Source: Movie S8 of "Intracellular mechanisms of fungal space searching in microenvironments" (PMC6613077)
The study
The authors grow the filamentous fungus Neurospora crassa in transparent microfluidic structures made of the elastic polymer PDMS, and use live laser-scanning confocal imaging to ask how hyphae (the growing filaments) and their internal organisation respond to confining geometry.

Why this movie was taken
It belongs to the experiments on frontal encounters, in which a hypha approaches a PDMS wall at a near-orthogonal angle. The strain used in the study carries GFP-tagged beta-tubulin, which labels microtubules. The movie is a single panel with a fluorescence signal overlaid on a grey transmitted-light image. The signal is shown in blue, green and yellow; this is most likely the microtubule GFP on an intensity colour scale, but the movie caption does not state the label or the colour code. The dark vertical band on the right of the first frame is presumably the edge of the PDMS wall. 56 frames; the frame interval is not stated and no clock is printed. Scale bar 5 µm.

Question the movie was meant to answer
What happens to the shape and growth of the hypha, and to the labelled signal inside it, before, during and after contact with the wall?

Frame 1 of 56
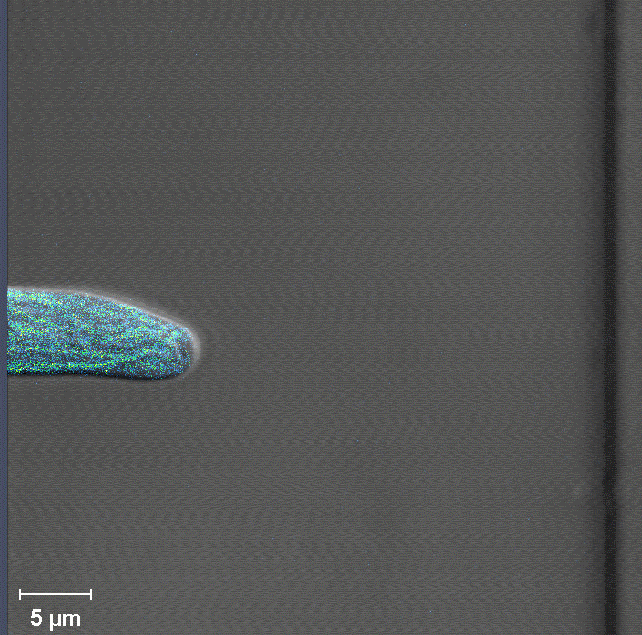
The system is a single Neurospora crassa hypha, a walled tube that lengthens only at its tip. In this fungus, turgor is known to push on the soft apical wall while secretory vesicles, gathered at the Spitzenkörper just behind the apex, deliver membrane and wall-building enzymes. Microtubules serve as long-range tracks for motors that carry vesicles, nuclei and other organelles, while actin handles much of the final delivery at the tip. The position of the vesicle supply largely sets growth direction, so a frontal collision tests whether this polarity machinery holds its course, shifts or breaks down when the wall blocks extension.

Here the hypha has not met the obstacle: its apex lies roughly 28 µm from the presumed PDMS edge, and the tube, about 6 µm wide, tapers to a smooth, rounded tip, as expected of a polarised apex. The signal, probably GFP-tubulin, fills the cytoplasm and forms wavy streaks running mostly lengthwise, consistent with microtubule bundles aligned with the growth axis. It thins at the extreme apex, where the tube also narrows; in other work on Neurospora, microtubules either end near the Spitzenkörper or pass through it to the apical membrane (PMC5133687), so the thinning does not mark that unlabelled body. The taper is lopsided, perhaps because the tip is steering slightly. One frame cannot show whether it is growing.

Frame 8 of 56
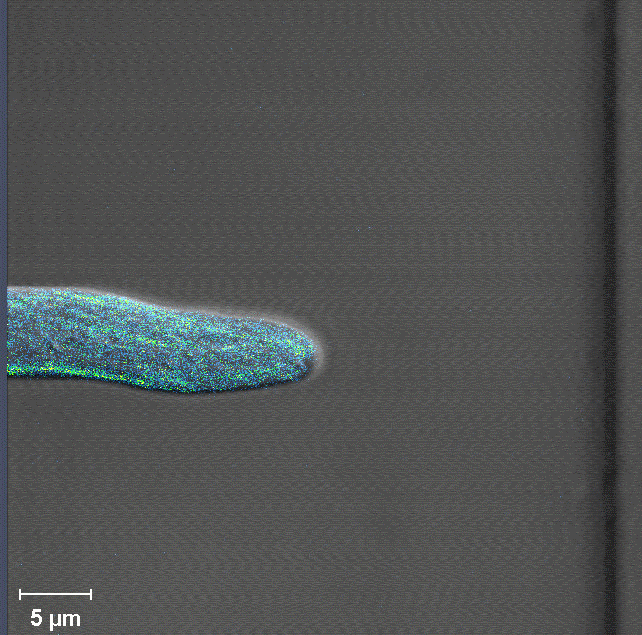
The hypha is actively extending: its apex moves forward by about 9 µm, in near-equal steps of roughly 1.2 µm per frame, leaving some 19 µm to the presumed wall. This implies that wall insertion and turgor-driven expansion are in balance; without a frame interval, the true speed is unknown. The older shoulder behind stays put while new tube forms ahead, as expected of tip growth. The formerly narrow apical taper has widened to nearly 6 µm, so wall just behind the apex was still extensible. The gentle bend and one-sided bulge left behind probably record a small shift in the vesicle supply, followed by straightening. It is unlikely to be a response to the distant wall.

The presumed microtubule streaks stay mainly lengthwise and keep pace with the tip, suggesting that the array is extended or renewed as the tube grows. A stronger streak along one flank behind the bulge may be a cortical bundle. The weakly labelled spot at the apex varies, so it remains poor evidence for a Spitzenkörper.

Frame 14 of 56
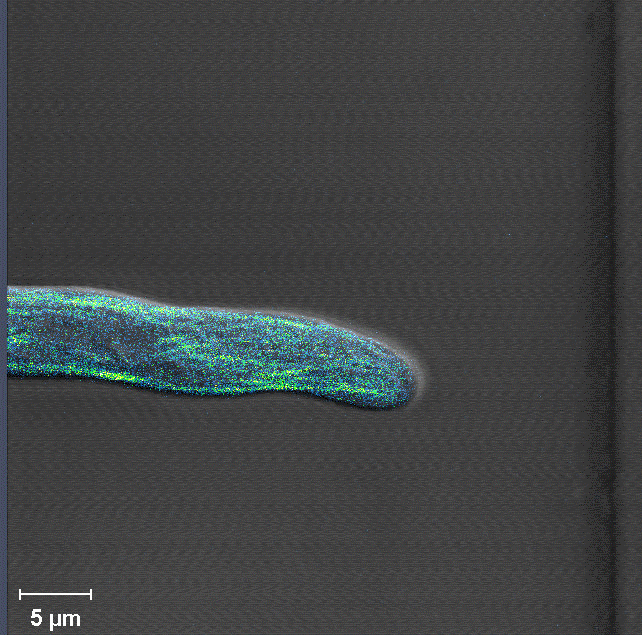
The hypha keeps extending at an almost unchanged rate but is now steering. Its apex advances about 7 µm, still a little over 1 µm per frame, while drifting some 2 µm toward the flank that carried the strong streak. From about frame 11 the far flank curves over the tip and the near flank becomes concave, while the older bulge and shoulder stay fixed. New wall is therefore being laid down asymmetrically at the apex, rather than the whole tube bending. The vesicle supply has probably shifted off-axis, as Spitzenkörper displacement is known to do in Neurospora. With about 13 µm still to the wall, this looks like ordinary meandering, so the straightening noted earlier was only temporary.

The presumed microtubules follow the new axis, with strong streaks along the inner side of the curve reaching into the young tip. They may help bias delivery or simply take the shorter path; the bend's timing cannot separate these. A streak-poor region farther back might hold organelles that exclude tubulin.

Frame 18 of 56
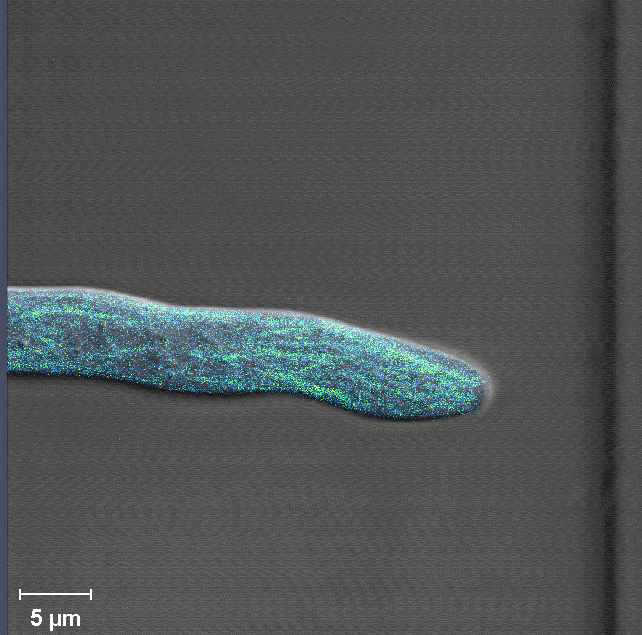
The hypha is correcting its course while still growing freely. Its apex gains another 5 µm or so, about 1.25 µm per frame as before, leaving roughly 8 µm to the presumed wall. Sideways drift slows, from about 0.35 to 0.15 µm per frame, but does not stop: the flank it was turning toward now bulges and curves back up to a more pointed, forward-facing apex, while the concave bend behind stays fixed. This is a record of where wall was added, so the vesicle supply has probably moved partly back toward the original axis. Such swings are common in freely growing hyphae, and the steady speed gives no sign that the wall is sensed at a distance.

The presumed microtubules no longer favour the inner flank. Streaks are spread more evenly, then include a strong one running along the opposite flank into the tip. That parallels the correction but cannot show that microtubules cause it, since a sharper focus in the last frame may also change which bundles, and how much apical signal, are visible.

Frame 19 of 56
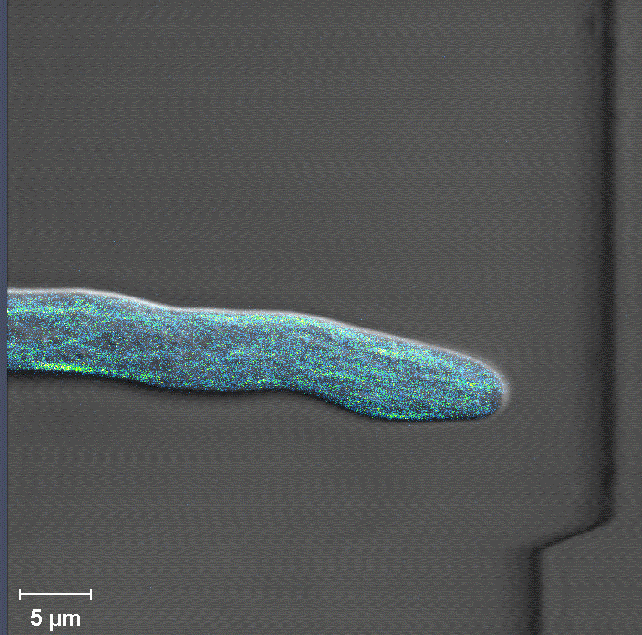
The hypha is still in free tip growth and now heads almost straight at the wall. Its apex gains a little over 1 µm, the same step as before, with almost no sideways drift, leaving roughly 7 µm ahead. The near flank extends nearly parallel to the wall-ward axis while the bend behind stays fixed, so the course correction is holding and new wall is probably being added more symmetrically around the apex. Neither speed nor taper suggests that the obstacle is sensed yet.

The presumed microtubules still run lengthwise into the young tip, with signal along both flanks and a thin, weakly labelled zone at the extreme apex. The flank streak at the concave bend has dimmed while another brightens farther back, consistent with bundles shifting or moving through the focal plane.

A step in the PDMS edge appears abruptly while the hypha stays in place; it is best explained by the stage moving partway through the scan, not by the hypha deforming the wall.

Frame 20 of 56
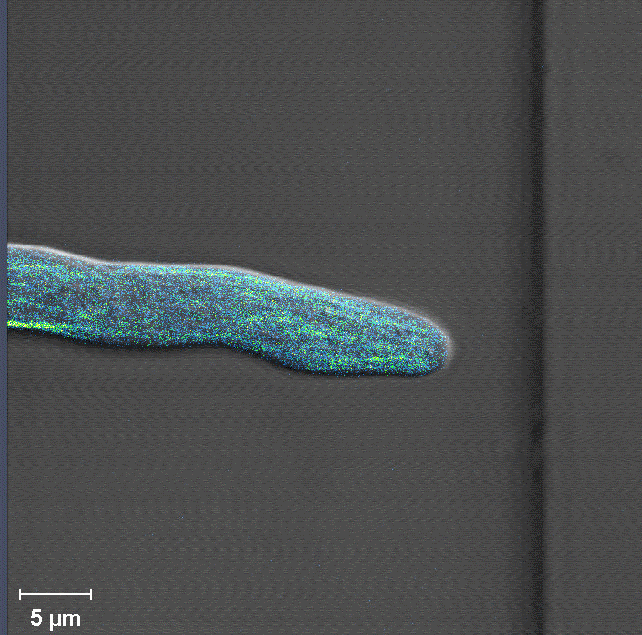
The hypha is still in free tip growth, and nothing suggests that it senses the wall yet. Its apparent jump backward is a stage shift that moves the old bends and the PDMS edge together. Measured against the wall, the apex gains about 1 µm, close to its usual step, leaving roughly 6 µm. The concave bend and older shoulder keep their shape while the tube ahead of them lengthens, so new wall is still being added only near the apex. The tip stays smoothly rounded but, once the stage shift is removed, slips perhaps 0.3 µm toward the near flank, so the hypha has not fully straightened and its supply of vesicles may still sit slightly off-axis.

The presumed microtubules still run lengthwise into the tip. The strong streak behind the bulge stays beside the same stretch of old wall instead of following the apex, consistent with a bundle held near the cortex.

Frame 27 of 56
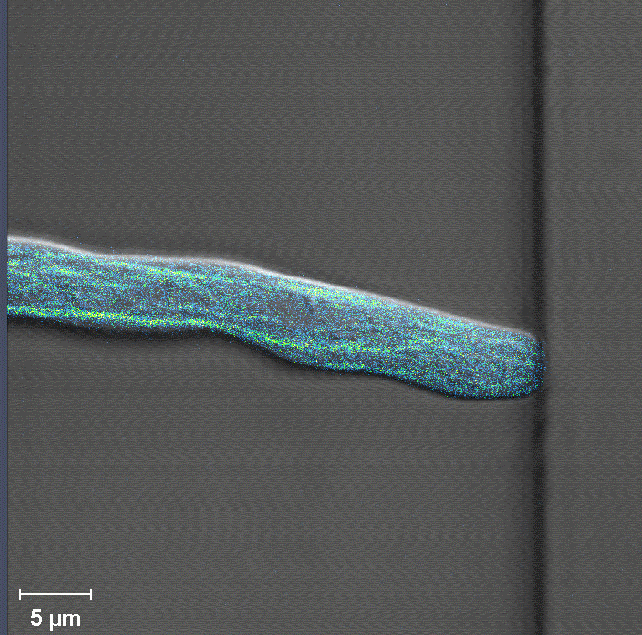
The hypha has hit the wall, and forward extension drops sharply. It keeps its usual step of about 1.2 µm per frame until its apex reaches the wall around frame 25, then gains only about 0.3–0.4 µm per frame as the rounded tip becomes blunt. Free growth thus continues right up to contact, with braking that looks mechanical: turgor presses the still-soft apical wall against the PDMS. Around frame 27, old bends shift back and sideways by roughly half a micrometre while the PDMS edge away from the contact stays put, suggesting that contact force is also deflecting the stiffer tube.

The near flank began a new bulge before clear contact, so the earlier course correction was only partial; this lobe is not yet evidence of evasion.

The presumed microtubules stay lengthwise behind the tip, but streaks are less distinct within it. Signal now reaches the blunt front, perhaps because the vesicle-rich zone has flattened or dispersed. The authors report that the Spitzenkörper disappears in early stages of such an encounter, and in their companion movie with a membrane dye its bright spot fades as a tip presses into the wall; here it is unlabelled. The flank streak extends farther forward than before, so it is not simply a fixed cortical bundle.

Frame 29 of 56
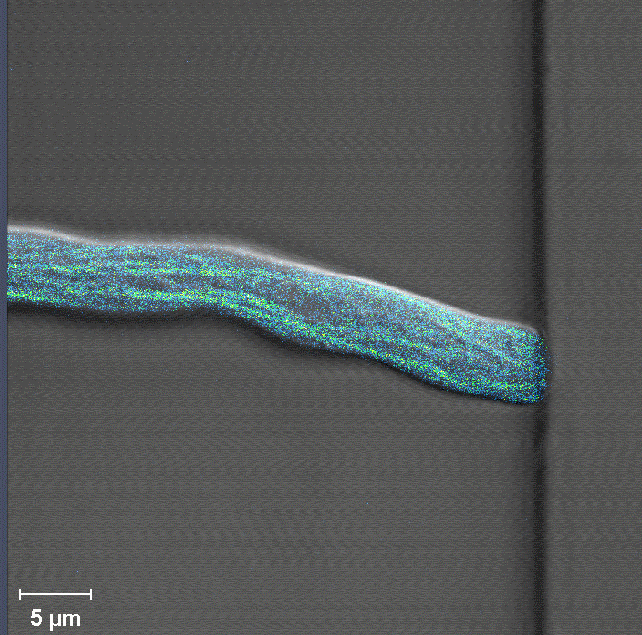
The blocked hypha is still adding wall, and that growth now deflects its own shaft while beginning to dent the obstacle. The front gains only about 0.2 µm over two frames, yet the older bends bow a further 1 µm or so toward the far flank, with perhaps some retreat, while the apex stays pinned. The length from bends to tip therefore probably increases, so the earlier drop in forward advance overstated how much growth had slowed. The shaft is probably bending under compressive load as turgor presses the apex on the wall; Candida hyphae are known to bend and buckle behind the tip in the same way against PDMS (PMC7488538).

The PDMS edge also yields slightly: directly in front of the apex it bows forward by about 0.4 µm, while it stays straight away from the contact. The soft apex spreads along the PDMS on both sides, its contact face becoming flatter, wider and squarer-cornered. Such spreading may be passive flattening plus continued wall delivery; it does not yet show a chosen escape direction.

The presumed microtubules bend with the shaft, staying lengthwise through the old curve. Streaks again reach into the tip, some toward the near corner, so the array has not collapsed, although a focus change may sharpen them.

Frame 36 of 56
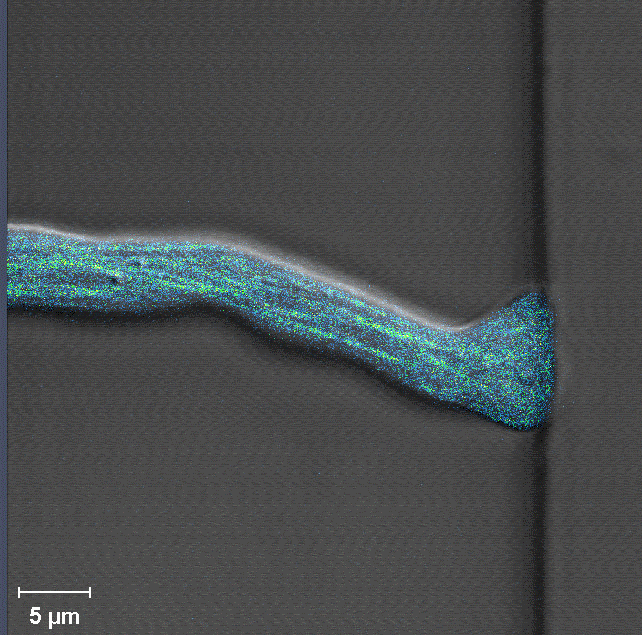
The hypha has turned blocked forward growth into steady sideways growth along the PDMS. Its contact face widens from about 5 to nearly 10 µm, at roughly 0.6 µm per frame, while the tube behind keeps its 5–6 µm width, leaving a neck and a flared tip. New wall is therefore still being confined to the young apex. Flattening under turgor alone could not easily sustain such enlargement, so vesicle delivery probably continues, spread across the face or divided toward its corners. The far corner advances about 2.5 µm and the near one about 2 µm, which may foreshadow two branches, but neither has yet formed a separate tube.

The apex also keeps pressing forward: in front of the middle of its face the PDMS edge bows outward by up to about 0.8 µm, with a pale rim ahead of it, while the edge beyond stays straight, so the elastomer is probably being indented. The older bends shift another 0.4 µm or so sideways until about frame 31 and then settle; spreading and indentation together may now take up growth that had been deflecting the shaft.

The presumed microtubules stay bundled lengthwise as far as the neck. From about frame 33 they begin to diverge within the flare, with one streak curving along the far flank into the far corner and others staying toward the near side, set in a more diffuse signal. The array is splaying as the apex widens rather than being lost.

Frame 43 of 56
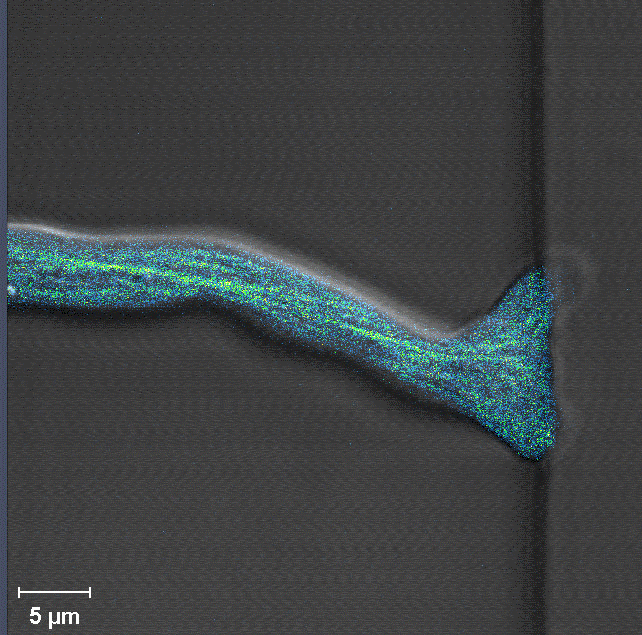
The blocked apex is now resolving into two competing growth sites. Its contact face widens from nearly 10 to about 13.5 µm at a steady 0.5 µm per frame, both corners advancing similarly (about 1.5–2 µm each) and narrowing, while the middle of the face turns slightly concave. The dent in the PDMS edge changes with it, receding in the middle and spreading toward the near corner. Delivery is therefore probably concentrating at the corners and declining between them, strengthening the earlier hint of branching. In other work on Neurospora, apical branching follows loss of the Spitzenkörper and formation of two new ones; neither step is visible here.

The presumed microtubules fan ever more widely from the neck, their two sides diverging by some 20–30° at frames 37–39 and about 40–55° by frames 41–43, with separate streaks running toward both corners. The array is thus not lost from the flare, and it may supply both sites, though it may also simply follow the new shape.

From about frame 38 a rounded outline grows beyond the PDMS edge at the far corner, reaching roughly 3 µm by frame 43, and a smaller one follows at the near corner from about frame 40. Faint label enters the far outline by frame 43, so it is cytoplasm rather than optical distortion: new apices are pushing past the edge, either into the elastomer or along a gap beside it.

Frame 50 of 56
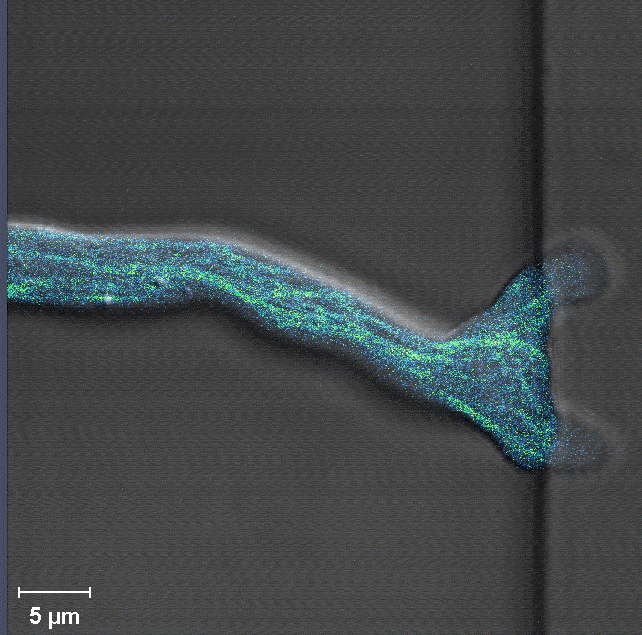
The hypha has converted the blocked apex into two separate growth tips, both now extending past the PDMS edge. Rounded lobes about 4–4.5 µm wide lengthen to some 5 µm beyond it, the far one leading early and the near one catching up, while the face between them stays put or relaxes slightly. Face widening slows to roughly 0.2 µm per frame, so new wall is probably being delivered mainly to the two lobes. Although the corners that gave rise to them pointed outward at about 45°, the lobes grow forward, nearly along the hypha's original course. The authors describe this as a return to the parent's directional memory and a penetration of the soft PDMS. The lobes' dim label suggests that they lie out of the shaft's focal plane, so a gap beside the elastomer is not excluded here.

The presumed microtubules show two routes from the neck: a lasting streak along the near flank toward the near corner and, by frame 50, a strong one on the far side that arches across behind the face instead of entering the far lobe, with shorter streaks pointing to that corner. Supply to both tips is plausible, but no bundles resolve inside the lobes. A bright granule travels almost 7 µm tipward along the old tube while a second one ahead of it hardly moves, which favours selective transport over bulk flow alone.

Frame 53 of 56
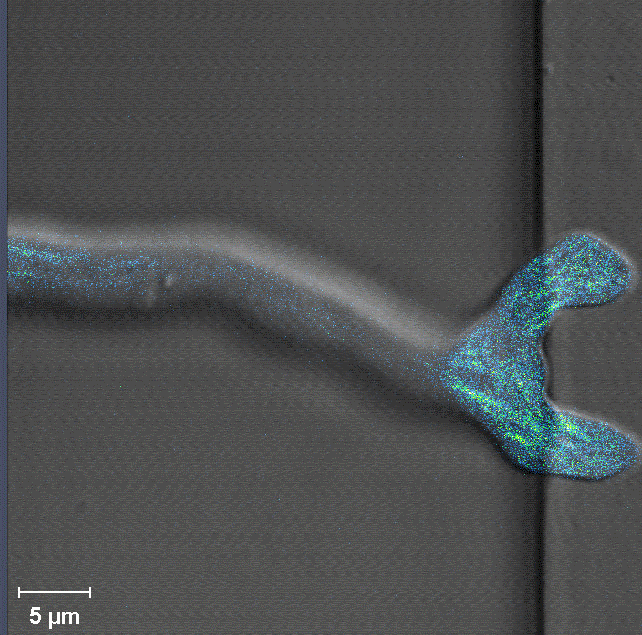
Both new tips are now growing steadily: they lengthen by about 1.3 µm (far) and 1.7 µm (near) in three frames, reaching some 6.5 µm past the PDMS edge, with the near lobe now slightly ahead. The face between them stays put, so wall delivery is probably confined to two apices. Together they add about 1 µm of tube per frame, somewhat less than the 1.2 µm of the single tip before contact. Both lobes run almost parallel to each other and to the hypha's heading before contact. That heading is also nearly perpendicular to the wall, so inherited direction and simple forward escape cannot be separated.

By frame 53 the lobes and flare are sharp while the old tube blurs. The fading along the shaft is therefore a focus change, not microtubule loss. The lobes must lie at another depth, which would fit a gap beside the elastomer, but Candida hyphae that truly invade PDMS also slope in depth (PMC7488538), so it does not argue against the penetration the authors report.

In focus, the lobes carry signal much like the flare's, so their dimness was largely defocus. Presumed microtubule streaks now enter both branches along their inner bends, which supports supply to each. The bright granule moves tipward about 1.3 µm per frame until frame 52, faster than its neighbour's 0.4 µm, consistent with motor transport more than flow.

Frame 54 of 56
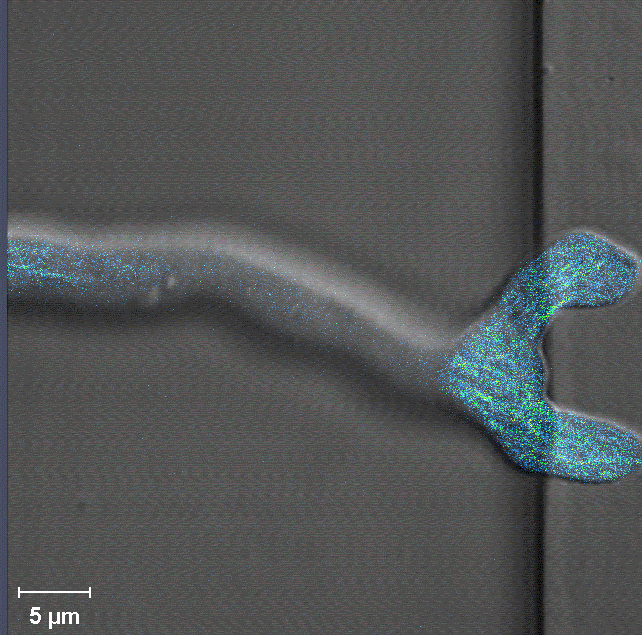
Both branches keep growing as independent tips, while the PDMS-facing wall between them stays fixed, so wall delivery probably remains confined to the two apices. The far tip gains about 0.3–0.5 µm. The near tip passes out of view, so it has advanced by at least 0.3 µm but its full gain cannot be measured. One frame is too little to say whether either branch is winning the competition for vesicle supply.

The presumed microtubules appear to be rearranging within a lasting two-way layout. The single strong streak along the flare's near flank breaks into several finer, roughly parallel ones, and the near branch's inner-bend streak fades as one along its outer side reaches toward the tip. The far branch keeps its inner-bend streak. Bundles may be sliding, turning over or leaving the focal plane, so the inner-bend route is not fixed. Two small granules in the old shaft barely move, so any tipward flow is not carrying everything along.

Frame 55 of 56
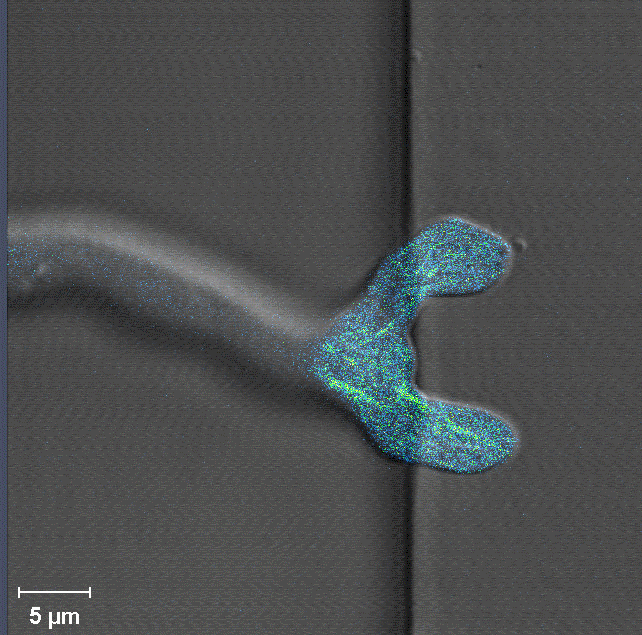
The branches are extending as two nearly matched tips, so neither is clearly winning the vesicle supply. The microscope stage has moved, but measured from the PDMS edge the far tip gains about 0.3 µm, to roughly 7 µm, and the near tip, back in view, reaches just over 7 µm, which is no more than about 0.2 µm beyond the point where it was cut off before. The wall between the branches stays fixed, as expected if delivery is confined to the two apices.

The presumed microtubules keep the two-way layout while individual bundles change. In the near branch, a strong streak is back at the inner bend, with another farther along the middle of the lobe, while the outer-side streak fades. In the flare, a short streak now points toward the far branch. Turnover, sliding or small focus shifts could each explain this. The old shaft's two granules again barely move.

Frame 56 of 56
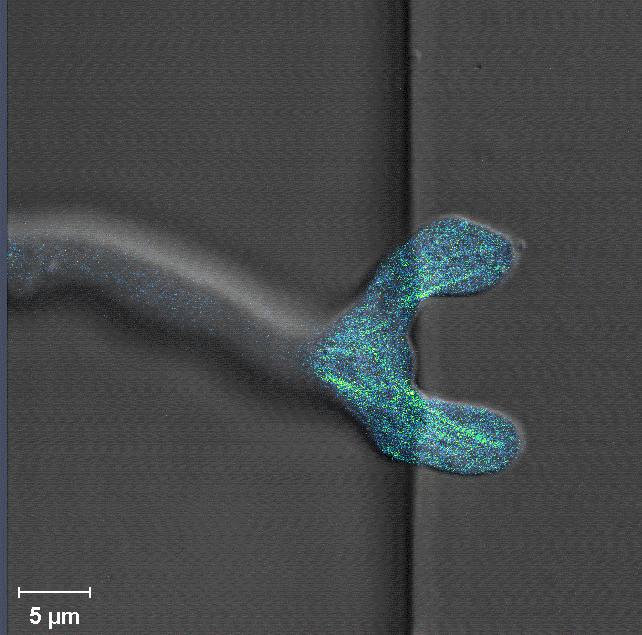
Both branches are still elongating when the movie ends, so the hypha has got past the block by splitting one apex into two lasting tips. The near tip gains about 0.4–0.5 µm and the far tip about 0.3 µm, both now more than 7 µm past the PDMS edge, while the wall between them stays fixed. Together they add some 0.7–0.8 µm, against about 1.2 µm for the single tip before contact, so splitting has not restored the full rate of tube extension, perhaps because both tips share one supply or meet resistance. The near tip's small lead is too slight to call dominance. The two tubes still run within about 6° of each other and close to the parent's heading, so both have kept its course.

The presumed microtubules still serve both branches. The near lobe's central streak lengthens tipward among fainter parallel ones, and the far branch's inner-bend streak strengthens and reaches farther into the lobe. This suggests that lengthwise bundles are re-forming along each new axis, which fits sustained supply but does not show that microtubules chose the branch sites.

